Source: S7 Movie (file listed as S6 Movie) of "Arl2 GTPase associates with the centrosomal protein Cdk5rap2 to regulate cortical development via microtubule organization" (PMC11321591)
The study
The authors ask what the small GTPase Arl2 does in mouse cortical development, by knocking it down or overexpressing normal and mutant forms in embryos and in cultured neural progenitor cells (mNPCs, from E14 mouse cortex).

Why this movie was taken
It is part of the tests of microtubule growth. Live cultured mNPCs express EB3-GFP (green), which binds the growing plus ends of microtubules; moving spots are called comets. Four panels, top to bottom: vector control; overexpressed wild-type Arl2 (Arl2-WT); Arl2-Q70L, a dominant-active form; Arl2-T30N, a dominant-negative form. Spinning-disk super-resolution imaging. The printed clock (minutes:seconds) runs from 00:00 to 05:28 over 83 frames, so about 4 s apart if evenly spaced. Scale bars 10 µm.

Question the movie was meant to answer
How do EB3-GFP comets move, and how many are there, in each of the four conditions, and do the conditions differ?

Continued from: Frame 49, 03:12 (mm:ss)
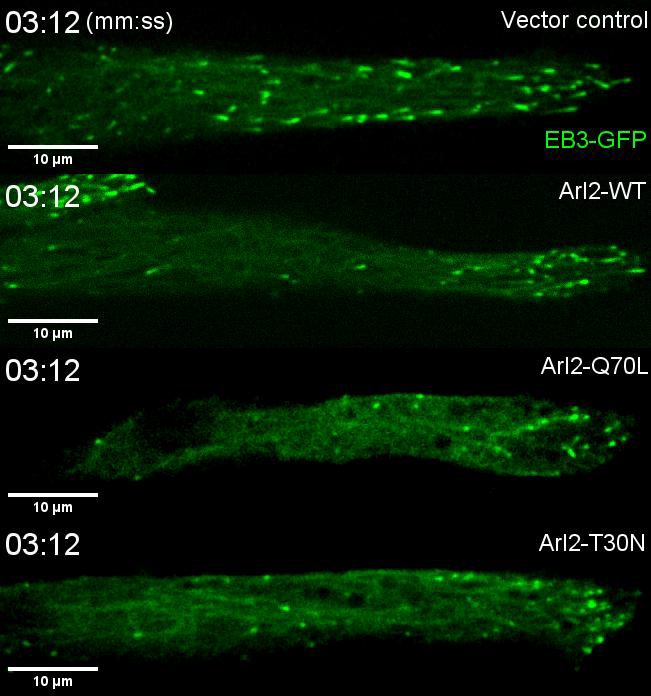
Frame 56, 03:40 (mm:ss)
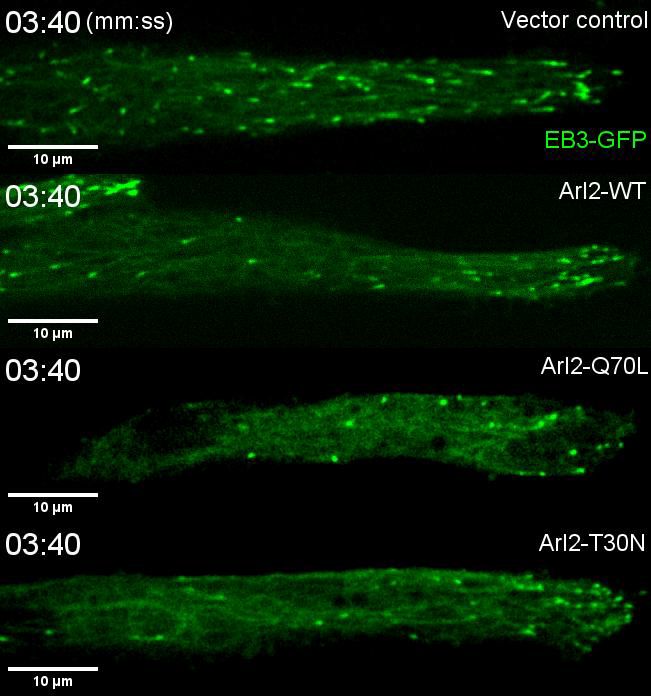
Microtubule ends keep turning over in all four cells while the control's tip slowly draws back, by about 1 µm since 03:12. Its long cap at the extreme tip is lost, and caps stack transversely just behind, probably where ends meet the withdrawing margin and turn or stop. The control's lower-edge file stays close-packed until about 03:36, then spaces out as its caps move on or lose EB3.

The Arl2-WT process also withdraws slightly at its far end. It refills its wide region with short, scattered caps, so the sparseness there was partly temporary; few can be matched securely for speed.

In Arl2-Q70L the tip thins, from about 16 bright caps to about 12, while round spots appear along both edges of the cell body. One on the lower edge drifts toward the tapered end by about 2 µm in 12 s, again a plus end facing away from the tip. The oblique line behind the tip persists, supporting EB3 along a microtubule or bundle.

Arl2-T30N's caps, earlier clumped behind the tip, now spread along its rim, which does not withdraw, and a few elongated caps occupy the shaft.

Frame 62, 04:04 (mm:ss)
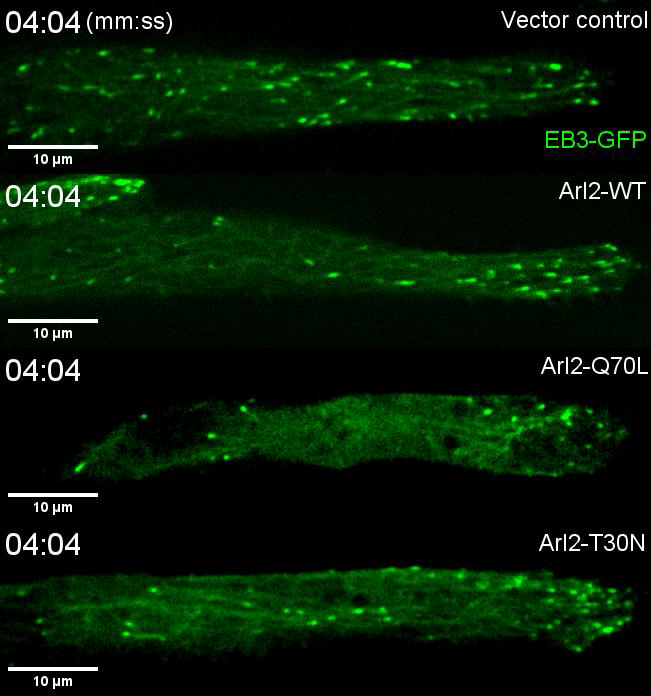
Microtubule growth in Arl2-Q70L has shifted toward the cell's two ends, partly because ends travelled there: the lower-edge spot runs about 3 µm from the body to the waist in 24 s (7 µm/min). Other spots gather in the tapered half and behind the tip, while those along the upper edge of the body are gone. A bright, elongated cap in the tapered end moves outward about 1.3 µm in the last 4 s, a one-step estimate near 19 µm/min. This again supports plus ends facing that way, and growth outward from the body toward both ends.

Control growth has slowed: distal caps now advance tipward at about 7 µm/min, against 10–12 earlier. The tip has been drawing back, so the array may be sliding rearward as well as polymerizing more slowly. The transverse stack at the tip disperses, and lower-edge caps briefly tilt outward around 04:00, as microtubules meet the margin.

In Arl2-WT, caps spread through the distal process, while its wide region thins again, so the refilling was temporary. One cap at the narrowing probably gains about 1 µm per 4 s tipward.

Arl2-T30N gains a row of compact caps in its shaft, running slowly tipward at about 5 µm/min, perhaps along a shared bundle; its tip remains crowded.

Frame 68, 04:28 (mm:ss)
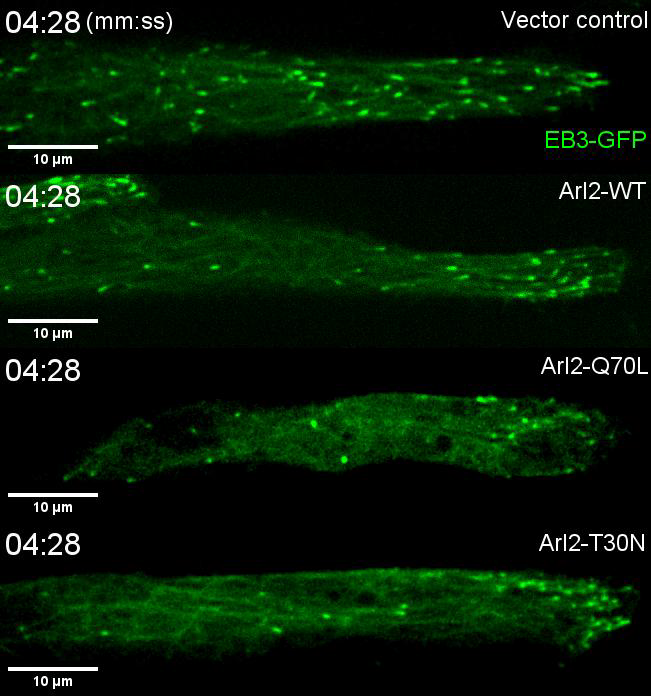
Plus ends in Arl2-Q70L keep starting and stopping. Its bright tapered-end cap hardly advances and fades by about 04:16, so the roughly 19 µm/min I took from one step was not a sustained rate. Growth probably ended at the cell's extremity, though defocus is possible. Caps spread around the spot-poor area at the opposite tip by about 04:12, then thin. Two bright, round spots later appear in the body, so its clearing was temporary.

In the control, several caps converge into one bright patch that shifts about 2 µm tipward in 8 s, then separates by 04:20, as expected if ends run past one another on neighbouring tracks; as a population, though, its caps stay near 7 µm/min. Arl2-WT loses most caps from its extreme tip, which is itself drawing back, while they gather along the lower distal margin again. One interior cap advances about 1.5 µm in 8 s (11 µm/min), while an upper-edge spot pauses, then creeps tipward.

Arl2-T30N's mid-shaft row runs on tipward at about 5–7 µm/min as it disperses, whereas a cap farther back heads away from the tip at about 8 µm/min. Its ends thus also diverge, and its tip stays crowded.

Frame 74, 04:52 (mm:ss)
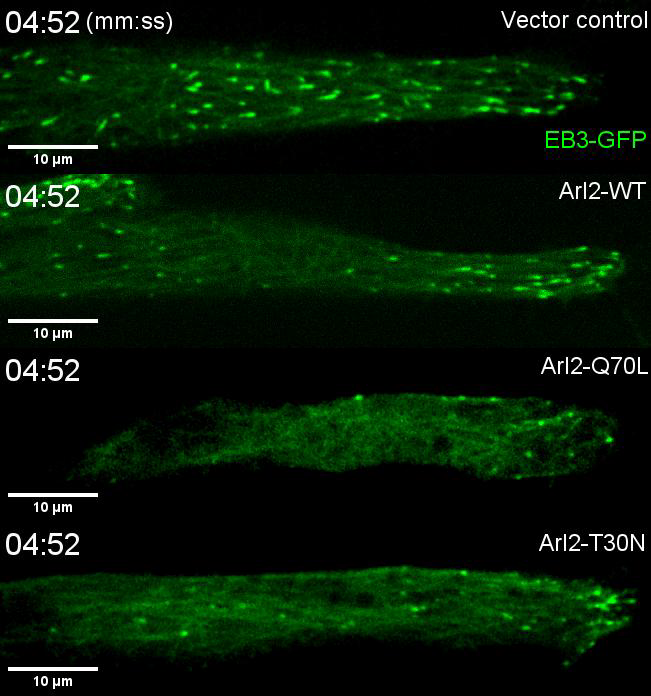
Microtubule plus ends continue turning over in all four cells, and Arl2-WT again sends growth right to its tip. One interior cap in the distal process advances about 2.2 µm in 8 s (16 µm/min) tipward, and by 04:52 caps occupy the extreme tip that had nearly emptied, while others remain along the lower distal margin.

In Arl2-Q70L, the two round body spots disappear and the tapered half loses its caps, leaving growth mainly along the upper edge and behind the tip. There, several caps line up by 04:48 on the oblique route, supporting a shared microtubule bundle. An upper-edge spot creeps about 1 µm tipward in 12 s (5 µm/min), and a bright spot at the tip barely moves, as paused growth would allow.

The control's extreme tip thins while caps gather along its lower edge, and curved caps in its shaft suggest bending microtubules. Arl2-T30N's caps stay crowded along its rim, including its lower corner, and still advance at only about 4–5 µm/min.

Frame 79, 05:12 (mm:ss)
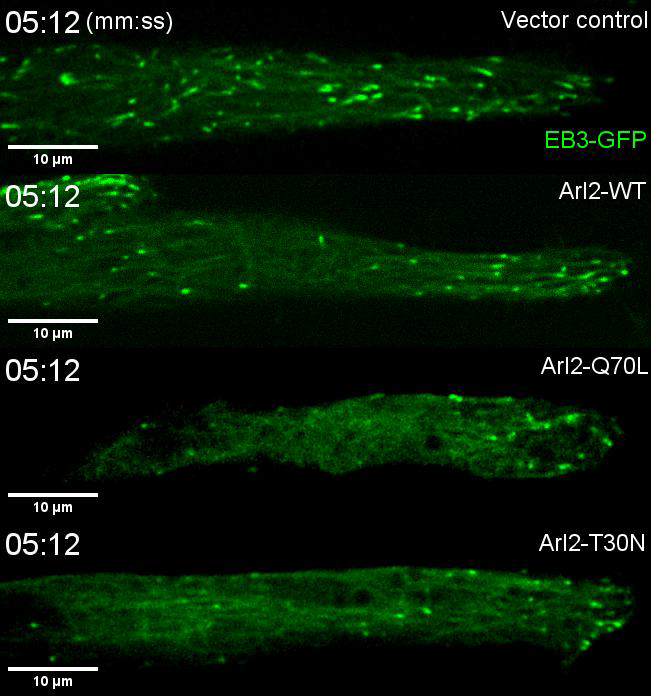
Microtubule plus ends keep polymerizing in all four cells, but several that reach a tip stall there. In the control, a cap reaches the extreme tip by about 05:00, and EB3 persists there with little further advance, so growth probably slows at the margin or new ends keep replacing old ones. Its rear fills with caps at many angles, again fitting a less parallel array.

Arl2-WT caps stream along the narrow process, and one remains near the extreme tip from about 05:04. A transverse cap at the shoulder at 05:12 shows that even this cell has a microtubule running across its axis.

In Arl2-Q70L, the bright round tip spot stays within about 0.5 µm for 20 s, too still for ongoing growth, so it is a paused end or an EB3 cluster. Yet caps multiply around it and behind the tip by 05:12, while a few return to the tapered half, so neither region has lost growth permanently.

Arl2-T30N's caps still line its fanned rim, though fewer are bright, and its shaft stays cap-poor.

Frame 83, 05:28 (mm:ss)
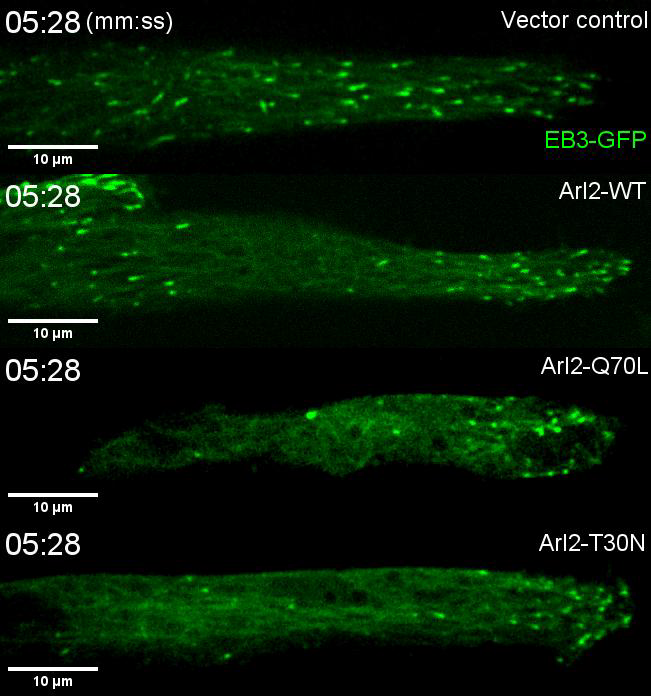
Plus ends are still growing and stopping in all four cells as the movie ends. In Arl2-WT's wide region, several caps again run away from the tip, two by about 2 µm in 16 s (8 µm/min), as most have there, so its microtubules keep growing outward in both directions. Two bright lower caps instead hold position, dim and vanish by 05:20, fitting arrest followed by cap loss, or defocus. The transverse shoulder cap creeps toward the margin and is also lost.

The control's lingering extreme-tip cap is gone by 05:24, so its stall was temporary, while a long cap advances tipward along the rear lower edge. In Arl2-Q70L, an intense spot lights up at the waist in the last two frames, perhaps an EB3 cluster or overlapping ends; caps again ring the spot-poor tip area. Arl2-T30N's rim brightens again above a cap-poor shaft.

Overall, growth persists in both mutants but is about half as fast as in the control, and many Q70L spots hardly move. T30N concentrates its caps at its tip. Single fields cannot establish condition-wide counts or speeds.

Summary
EB3-GFP marks plus ends while they add tubulin, so each comet reports one growing microtubule and its loss usually reports arrest or defocus. In these neural progenitor cells, microtubules grew, paused and were replaced throughout.

Growth ran outward. Control ends moved tipward along the distal process, but those in the rear also ran the other way (01:28, 03:12). Nearly all traceable Arl2-WT ends moved tipward in its narrow process and mostly away from it in its wide region (00:36, 05:28), as if microtubules started between the two. Arl2-Q70L and Arl2-T30N diverged similarly, more slowly. Control ends splayed and lost caps at the margin (01:00–01:12). After about 02:40 the control and Arl2-WT tips drew back by about 3 µm, and control growth slowed from roughly 11–12 to 7–9 µm/min after about 03:45. The control array may also have slid rearward, and light damage is possible. Arl2-T30N kept caps crowded at a steady tip; Arl2-Q70L had many near-still spots. In yeast, GTP-locked Arl2 reduces microtubule number and lengthens pauses without changing assembly rate [PMC4574351]; tubulin supply is not measured here.

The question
The movie answers this for these cells. Typical tipward comets moved at about 10 µm/min in the control, 8 in Arl2-WT, 5 in Arl2-Q70L and 5.5 in Arl2-T30N, including the T30N tip. Individual speeds overlapped, but the mutants were about half as fast from the start, and the gap narrowed as the control slowed. Q70L also had the most near-still spots. Bright caps averaged about 58 per frame in the control, 31 in Arl2-WT, 31 in Q70L and 46 in T30N, but these cells expose different areas: per area, Q70L and T30N were only modestly below the control, and the size of that gap depends on the brightness cutoff. T30N held about 40% of its caps in the last sixth of the visible cell, against about 30% falling to 16% in the control. One field per condition, and a denser neighbouring Arl2-WT process, rule out condition-wide conclusions.

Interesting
1. Arl2-T30N growth is slow yet concentrated at the tip. Slow ends may simply spend longer there, or nucleation or rescue may be local. The crowding and speed are clear in this cell; the cause is a guess. Volumetric comet tracking, tubulin photobleaching and γ-tubulin or CLASP labelling would test it.

2. Ends diverge from an interior zone in all four cells, so opposing motion is not a mutant effect. The zone may hold the centrosome or acentrosomal sites; in radial glia, basal-process varicosities grow microtubules both ways through CAMSAPs [PMC11479994]. I am confident of the divergence in the control and Arl2-WT, less so of its origin. Centrosome, Golgi and CAMSAP markers would locate it.

3. Arl2-Q70L has a bright EB3 spot at its tip that stays put for 20 s (04:52–05:12), and another flares at its waist (05:24–05:28). They could be paused ends, EB3 clusters or, at the waist, a centrosome coming into focus. Pericentrin and tubulin co-labelling, faster z-stacks and nocodazole would separate these.

